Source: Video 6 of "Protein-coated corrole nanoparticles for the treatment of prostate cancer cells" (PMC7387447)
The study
The authors make nanoparticles with a core of a fluorescent, fat-soluble gallium corrole, called (2)Ga, coated with human serum albumin (HSA). They add them to cultured human prostate cancer cells (DU-145) and test whether and how the corrole enters the cells and what it does to them.

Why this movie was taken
It belongs to a lysosome experiment. Live DU-145 cells were loaded with LysoTracker green (150 nM, 30 min), washed three times, and given 20 µM (2)Ga/HSA nanoparticles. This file shows only the red channel, set to detect (2)Ga (405 nm excitation); the LysoTracker channel of the same field is a separate movie. The t = 0 frame is before the nanoparticles were added; the authors note that some red signal inside cells at that time is autofluorescence, possibly from LysoTracker. Single panel, LSM700 confocal, ×20 objective, 4 frames over 30 min, with the time printed at upper left. No scale bar is given.

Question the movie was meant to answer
Does the red signal in the cells change after the nanoparticles are added, and if so when and where in the cells?

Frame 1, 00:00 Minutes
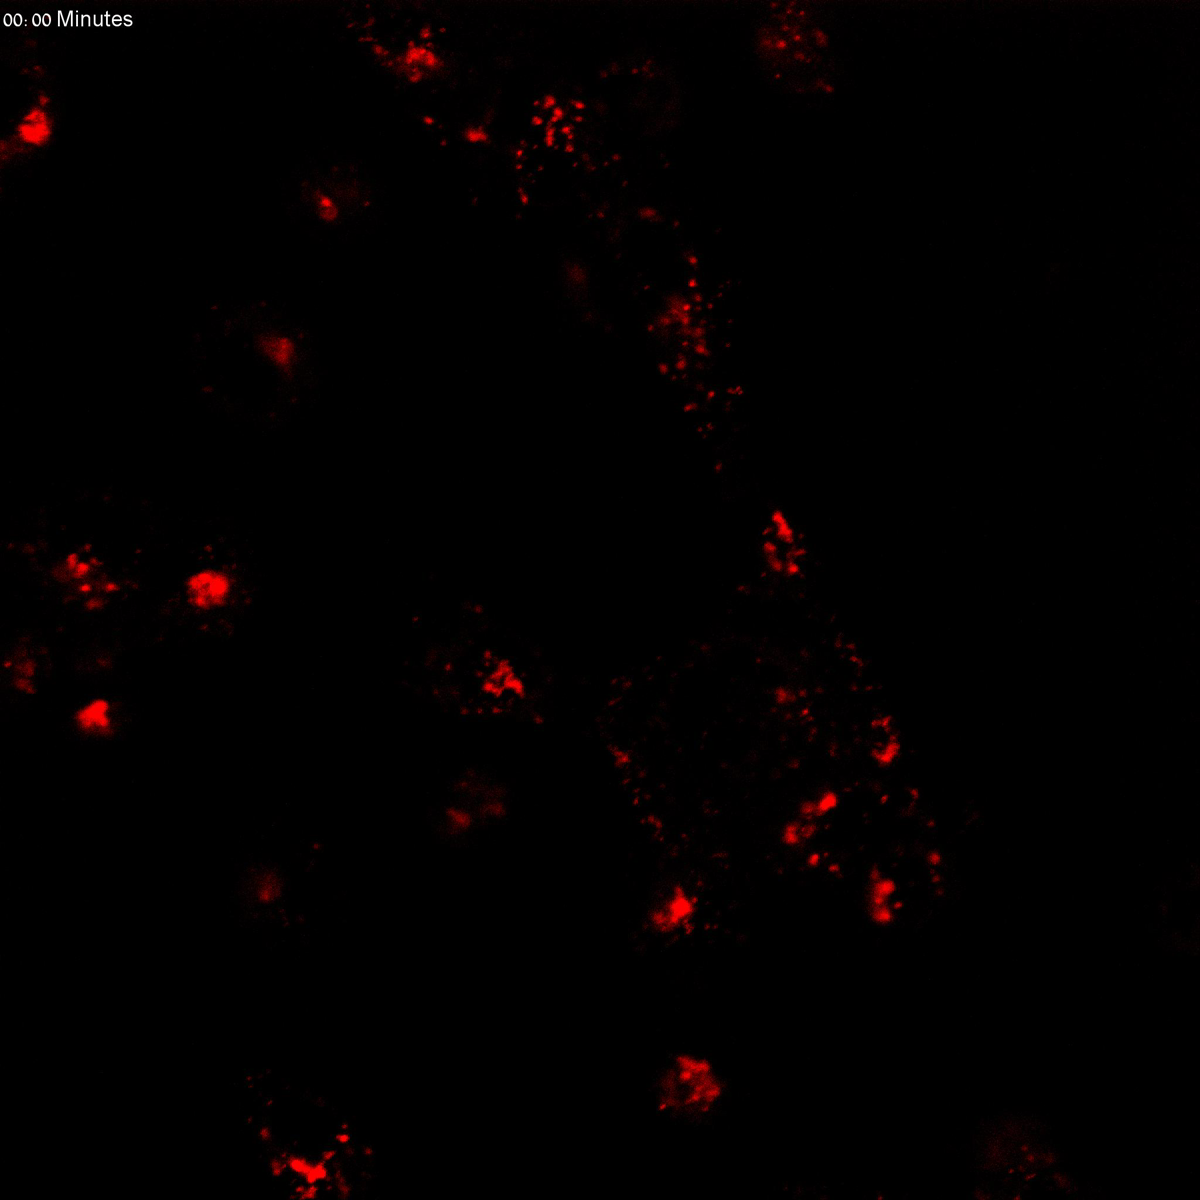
These living DU-145 prostate cancer cells are about to meet a fat-soluble fluorescent drug, (2)Ga, carried in an albumin coat. Cells generally take up albumin and particles by endocytosis, passing them through endosomes to lysosomes, the acidic compartments where protein is digested. LysoTracker, a weak base, becomes protonated and trapped there. The experiment asks whether the corrole enters, and whether it follows that route or, once released from its coat, spreads into other membranes.

No corrole is present yet, so the signal in the (2)Ga channel is a pre-existing background. It comes from vesicle-like puncta: many cells gather them into a dense cluster on one side, while others, such as those in the elongated chain of cells, scatter them through the cytoplasm. That pattern fits lysosomes and late endosomes, which commonly collect near the nucleus, so the source is probably LysoTracker spilling into this channel, perhaps with lysosomal pigment such as lipofuscin; this channel alone cannot separate them. The rest of the cytoplasm, the nuclei and the cell borders are nearly dark, and some softer clusters probably lie out of focus. Bright puncta alone will therefore not prove uptake; signal rising above this baseline, or appearing in the dark regions, would be more informative.

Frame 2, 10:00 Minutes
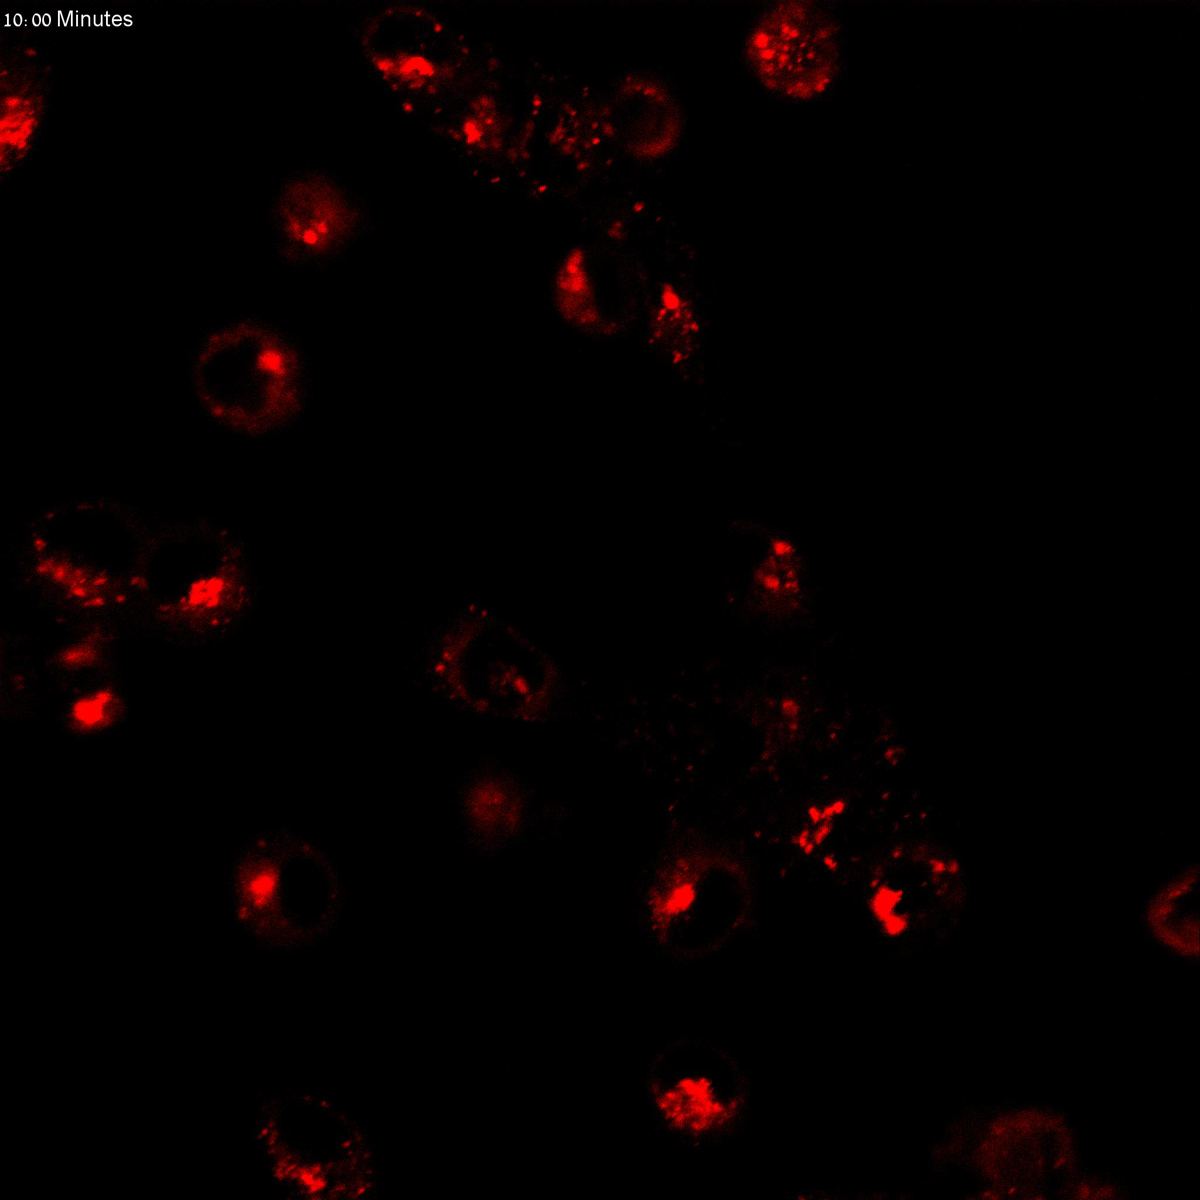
Within ten minutes of the nanoparticles being added, many cells have taken on (2)Ga signal in cytoplasm that was nearly dark before. A soft haze now fills the cell bodies and outlines dark nuclei, most clearly in the rounded cells, while the flatter cells of the chain stay mostly punctate. In the LysoTracker channel of this field the cytoplasm beside the vesicles keeps its brightness, whereas (2)Ga signal there more than doubles, so spillover or a focus change alone cannot explain the gain.

The haze spares the nucleus and forms no sharp surface rim, which fits a fat-soluble corrole partitioning into internal membranes such as the ER or mitochondria. In another uptake movie of this study, imaged every 30 seconds, a faint rim at the cell surface comes first and the interior lights within minutes, so the corrole probably leaves its coat at the plasma membrane, a stage that a ten-minute gap would miss. The juxtanuclear clusters persist, some brighter; corrole may be entering endosomes and lysosomes, but spillover remains there. Their persistence argues against wholesale lysosomal rupture as the source of the haze. The spread cells have also begun to retract: the vesicle-filled tail of the upper chain has drawn back, leaving only a thin strand toward its neighbour.

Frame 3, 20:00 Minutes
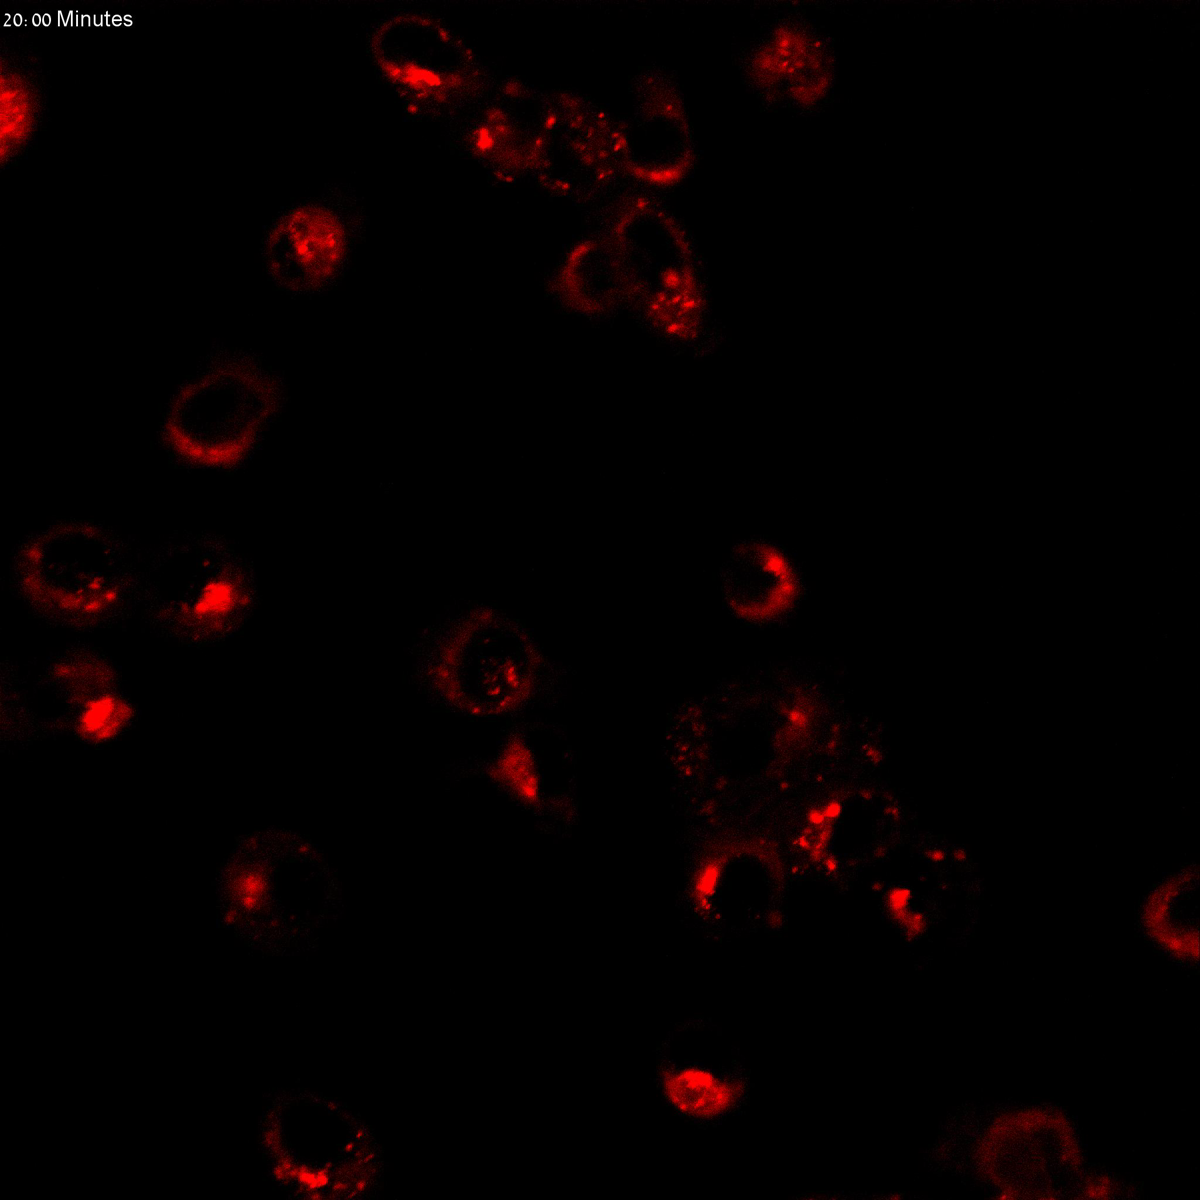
The cells continue to accumulate (2)Ga through their cytoplasm, and the signal now reaches cells that were still largely punctate at ten minutes. In the upper chain, a smooth haze outlines dark nuclei around the surviving puncta, while rounded cells show brighter perinuclear crescents. Gain is uneven: the two cells at the field's right-hand margin rise by only about a fifth to a quarter, and a few others, including the end cell of the lower chain, dim as they move or change shape. Nuclei remain excluded, as expected if corrole keeps partitioning into membranes.

The cells are also losing their shape. The bridge between the two chains is gone, the cell that formed it has rounded up, and both chains have contracted. The LysoTracker channel shows pale, balloon-like blebs on several cells; their interiors carry almost no (2)Ga, so corrole seems held on organelle membranes rather than loose in the cytosol.

Most juxtanuclear clusters persist, but the field has lost over a third of its starting LysoTracker signal, unevenly from cell to cell. In the rounded, blebbing cell left of centre, which swapped a compact cluster for a ring, the cluster has gone from both channels and only small dots circle the nucleus. Its vesicles have probably dispersed or leaked, although bleaching or a shifted optical section could contribute.

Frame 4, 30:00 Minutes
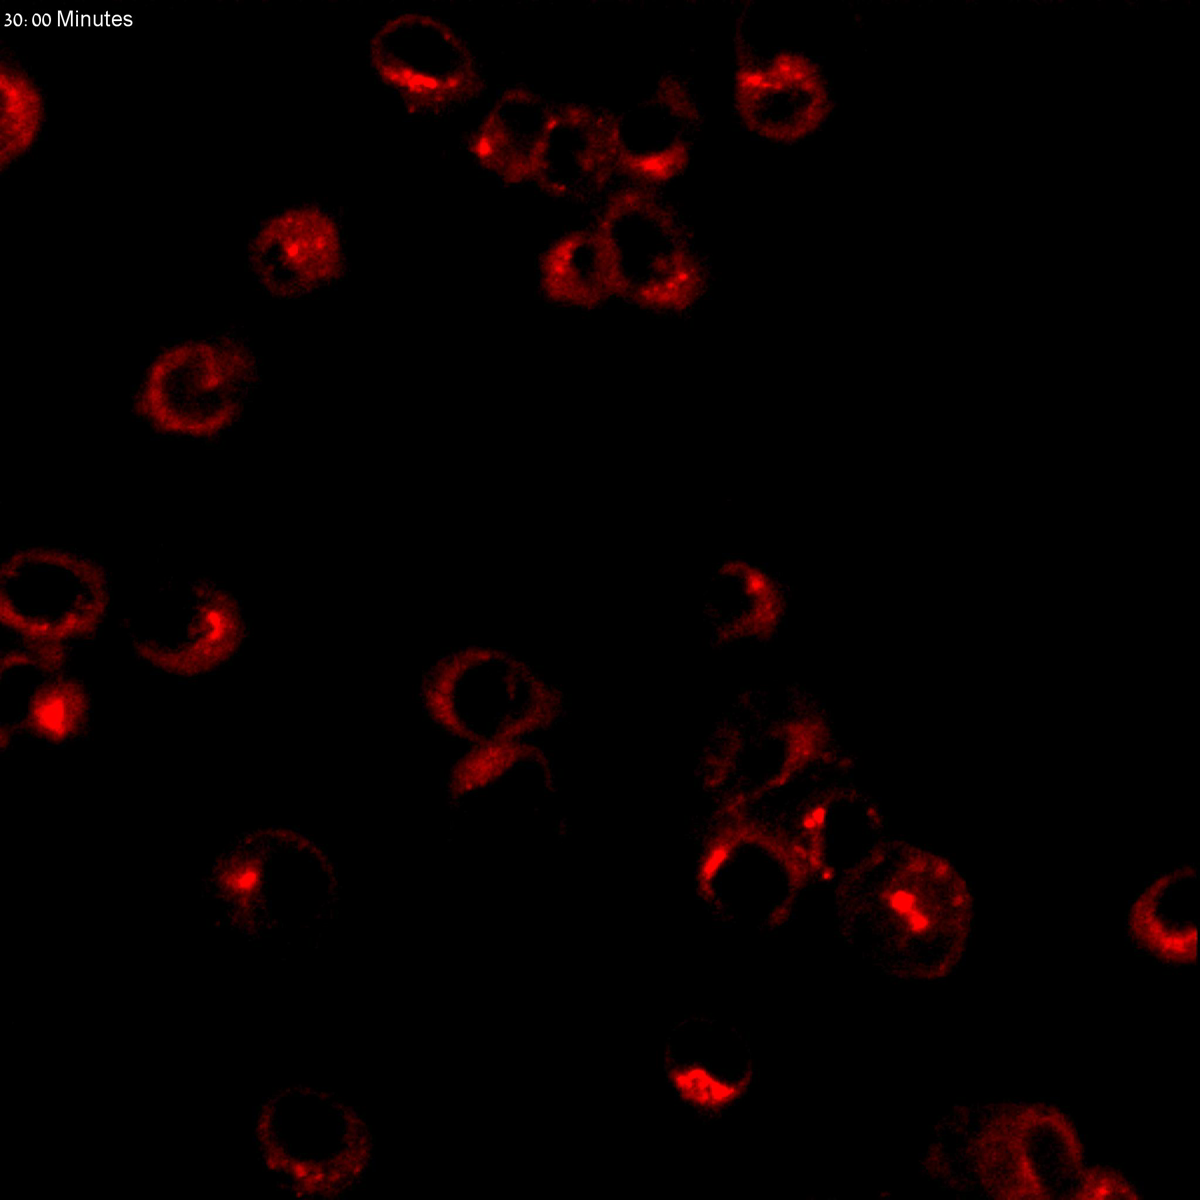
The cells now hold (2)Ga as a near-continuous cytoplasmic pool, with far fewer discrete vesicles standing out. The upper chain shows smooth rings around dark nuclei where many puncta were distinct ten minutes ago, and the end cell of the lower chain, then reduced to a cluster and a few dots, now glows out to its edge. Corrole probably continues to partition into ER, mitochondria and other internal membranes; nuclei remain largely excluded.

Most cells now carry blebs. Here these appear only as hints, such as the thin arcs beside the small cell near the centre and the isolated cell beyond the upper chain, but the LysoTracker channel shows pale balloons, many about as wide as the cell body. Their dark interiors here suggest that the corrole-bearing organelles stay behind in the shrunken body. In injured cells elsewhere, blebs form when membrane detaches from the cytoskeleton and pressure pushes it out (PMC3513597); swelling injury is a likely reading, but death is not shown.

Puncta have faded or blurred partly because the haze now drowns them, but LysoTracker itself has dropped to about a third of its starting signal, half of that seen ten minutes ago. Lysosomes are probably leaking or losing acidity, although bleaching can also remove this dye. Some clusters stay bright in both channels, so the loss is partial.

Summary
These prostate cancer cells take up a fat-soluble corrole delivered in an albumin coat, and its fluorescence spreads through their cytoplasm but is largely excluded from the nucleus. At 0 minutes, before nanoparticles, the cells show only puncta that match the LysoTracker channel of the same field, so spillover from lysosomes is the likely main source. By 10 minutes many rounded cells have a cytoplasmic haze around dark nuclei, while flatter chain cells remain mostly punctate and begin to retract. By 20 minutes the haze reaches much of the upper chain, the bridge between the chains is gone, and the LysoTracker channel shows blebs on several cells. By 30 minutes most cells hold a near-continuous cytoplasmic pool, and most carry pale blebs whose interiors are nearly free of (2)Ga. Corrole probably leaves its coat at the cell surface and partitions into ER, mitochondria and other membranes. LysoTracker falls to about a third of its starting signal, unevenly between cells; lysosomes probably leak or lose acidity, although bleaching and focus may contribute. Some bright clusters survive.

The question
Yes: the signal rises and changes place after the nanoparticles are added. Mean signal in the field nearly doubles by 10 minutes, barely rises by 20, and reaches about 2.3 times the start at 30. The gain appears as perinuclear and cytoplasmic haze, spreads unevenly to more cells, and leaves nuclei mostly dark. Because LysoTracker falls over the same period, spillover cannot explain the rise. The movie answers when and where clearly at the level of cytoplasm versus nucleus, though only to ten-minute precision. It answers only partly for organelles: clusters still mix spillover with any lysosomal corrole, entry occurs between frames, and lysosomal damage is probable rather than proven. No untreated LysoTracker time course was available to measure bleaching.

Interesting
First, cells round up, separate and bleb as corrole accumulates (high confidence that this happens, moderate that corrole causes it). Cells in a control movie of the study's light-toxicity experiment keep their shape for 15 minutes, but with different imaging. Untreated, LysoTracker-loaded cells under the same 405 nm scans, with a membrane-impermeant death dye, would test cause and membrane rupture.

Second, (2)Ga is nearly absent from bleb interiors that still hold faint LysoTracker haze. This fits corrole bound to organelle membranes rather than dissolved in cytosol (moderate confidence, because dim signal could fall below the black level). ER and mitochondrial markers alongside corrole would test it. The dark medium probably reflects confocal sectioning and detector settings: in another uptake movie, without optical sectioning, the medium glows around initially dark cells, so complete quenching inside the particles is unlikely.

Third, rounded cells generally gain haze before flatter chain cells. They may take up corrole faster, or simply offer thicker cytoplasm to the optical section (low to moderate confidence); chain cells also brighten as they round. Z-stacks with a volume dye and flow cytometry of corrole content per cell would test this.

